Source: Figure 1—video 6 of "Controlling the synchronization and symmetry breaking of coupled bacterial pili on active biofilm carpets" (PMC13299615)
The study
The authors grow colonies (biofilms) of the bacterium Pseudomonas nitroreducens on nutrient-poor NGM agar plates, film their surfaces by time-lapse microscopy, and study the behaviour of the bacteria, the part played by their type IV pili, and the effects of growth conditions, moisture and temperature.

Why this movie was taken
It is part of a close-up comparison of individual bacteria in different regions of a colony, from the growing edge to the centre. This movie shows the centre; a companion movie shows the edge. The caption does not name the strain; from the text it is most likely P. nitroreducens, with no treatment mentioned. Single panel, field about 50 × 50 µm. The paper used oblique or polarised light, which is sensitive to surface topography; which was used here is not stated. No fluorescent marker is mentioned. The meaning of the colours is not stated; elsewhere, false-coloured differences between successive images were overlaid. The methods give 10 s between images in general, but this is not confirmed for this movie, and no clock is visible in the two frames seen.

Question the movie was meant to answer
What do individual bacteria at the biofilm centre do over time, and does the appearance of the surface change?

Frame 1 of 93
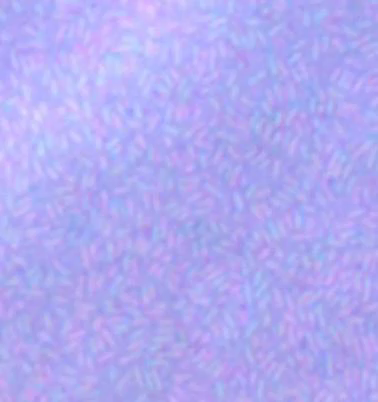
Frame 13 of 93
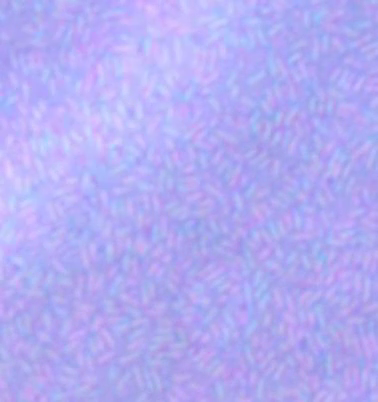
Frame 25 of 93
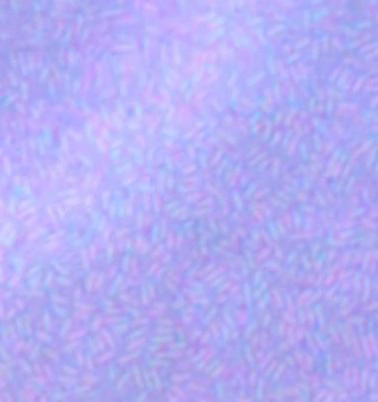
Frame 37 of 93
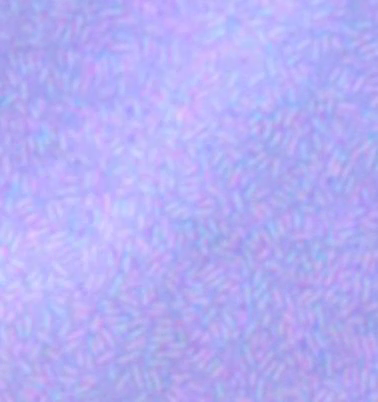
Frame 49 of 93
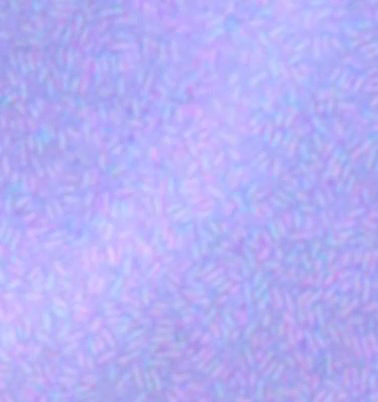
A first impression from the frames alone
A surface wave passes through the crowded cells without carrying them. Seen: a bright diagonal band moves steadily about 33-36 µm, while recognisable features (first dark gap, parallel stacks, bright patch) stay within a fraction of a cell length. Each patch shifts forward as the band arrives and back after it (about 0.3 then 0.6 µm in the notes). Inference: this is a travelling phase of shared displacement and tilt in a cohesive mat, not a migrating raft. Established: pili can pull on neighbours, but no pili or force source is visible here.

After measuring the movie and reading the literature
Wave nudges packed bacteria forward, then back again
As a surface wave crosses a dense bacterial colony, the packed cells appear pushed about a third of a micrometre in the wave's direction and then drawn back, so the wave travels some 34 µm while the cells keep their places.

At the centre of the colony the bacteria form a close-packed layer, and a bright diagonal band sweeps through it for 33.7 µm on a steady course. The cells do not go with it: every tested patch can still be recognised between first and last images, with a median shift of 0.30 µm. The file holds 31 distinct images, each shown three times.

The cells do appear to move, in a pattern tied to the band. Ahead of the crest they go forward along the direction of travel, at the crest they stop, and behind it they go back. The forward shift is 0.25-0.34 µm and the raw return 0.55-0.65 µm. Most of the excess on return depends on drift correction, so I claim no net rearward step. The motion axis turns with the curved front. Static texture under the same moving brightness gives no such signal, a planted 250 nm shift is recovered, and shuffled or mirrored arrival maps lose it.

The strongest check is Figure 1-video 3, where a bright wave moves right and down and a dark one moves up in the same film. Both push the texture forward and then back along their own direction, which argues against parallax fixed by the lamp. That makes 3 of 3 wave passages in two movies, on window averages; single windows were not counted. The dark band also has some sideways motion. The colony edge is a weak control: it loses its texture in fingers and interior alike, at another magnification.

This supports a deformation passing through a cohesive mat, not a migrating group. Its nature is not settled. Read as in-plane strain, it is about 3% squeeze ahead and 4% stretch behind, but the test of squeeze as the cause of brightness went against it (r 0.66, against 0.90 for brightness following displacement). Tilt of the lifting top layer fits better, and refraction by a wet surface is not excluded. Height maps and killed or pilus-null close-ups are missing. Pili cannot be seen; their role rests on the paper's text on PA14 pilB.

The headline is already in the paper: its text and this movie's caption say central cells stay attached and lift in a Mexican-wave manner. In the text and the figures opened I found no measured in-plane motion; displacement is plotted only for the model. Supplements 2-7 of Figure 1 were read by caption only. Myxococcus rippling differs, since most cells there travel with crests. Liu et al. 2024a on P. aeruginosa is the main precedent and could not be opened, so novelty is uncertain.

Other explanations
1. Migrating raft or density band: cells stay within about 0.3 µm median while the band goes 34 µm. <2%.
2. Stage drift: motion is local and band-locked, nulls flat; drift does set the size of the backward overshoot. <2%.
3. Tracker bias from moving brightness: control gives at most 1.3 nm/image. <2%.
4. Focus change plus fixed oblique light: opposed by the axis turning with the front and by motion along each wave's own direction. About 3%.
5. Refraction through a tilted wet surface: follows travel direction, so NOT excluded by the direction test. For: displacement tracks brightness, r 0.90. Against: size seems too large unless several µm of fluid cover the cells (inference). About 10%.
6. Tilt or bending of the surface layer: real cell movement with displacement proportional to slope; fits r 0.90 and the paper's lifting cells. About 45%.
7. In-plane squeeze and stretch: fits the forward/back order; opposed by r 0.66. About 35%. Items 6 and 7 cannot be separated without height maps and may both hold.

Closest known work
PMC13299615 (opened; source, nearest): same movie and main idea, attached cells lifting in a travelling wave, pili-dependent in PA14 by its text. What is left as new: measured in-plane motion along the travel direction, forward then back, its size, and its same sign in bright and dark bands.
Liu et al. 2024a, cited there for large-scale pili-driven activity and spiral waves in P. aeruginosa: likely the closest precedent, not found in PMC (searches 20, 24, 30, 39) and not opened; it may already report cell displacement. Xu et al. 2023, also cited, not found (search 31).
PMC3459850 (opened): Myxococcus rippling; travelling bands too, but most cells travel with the crests and reverse on crest collision.
PMC8599862 (search 24 only, not opened): Vibrio biofilm reorientation driven by growth, not a passing wave.

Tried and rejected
Measurements against or limiting the reading: (a) brightness fits the squeeze-thickening slope only at r 0.66, displacement at 0.77 raw and 0.90 drift-corrected. (b) The rearward overshoot depends on drift reference and is absent in the video 3 sums; no ratchet claimed. (c) Video 3 drifts by over 2 px and needed median subtraction; step correlation there is only 0.70. (d) In the dark band, sideways motion reaches about 12 nm/image near the crest, so motion there is not purely along travel. (e) Texture contrast falls to 0.85 in the band, while fine/mid sharpness stays 0.99-1.01: vertical lift neither shown nor excluded. (f) The edge movie's interior loses texture as its fingers do (0.93 to 0.28 and 0.94 to 0.21), at other magnification, so it is a weak control. (g) Strain does not return to zero. Speed per minute not given: interval unconfirmed. A check returned nothing; rerun as a check.

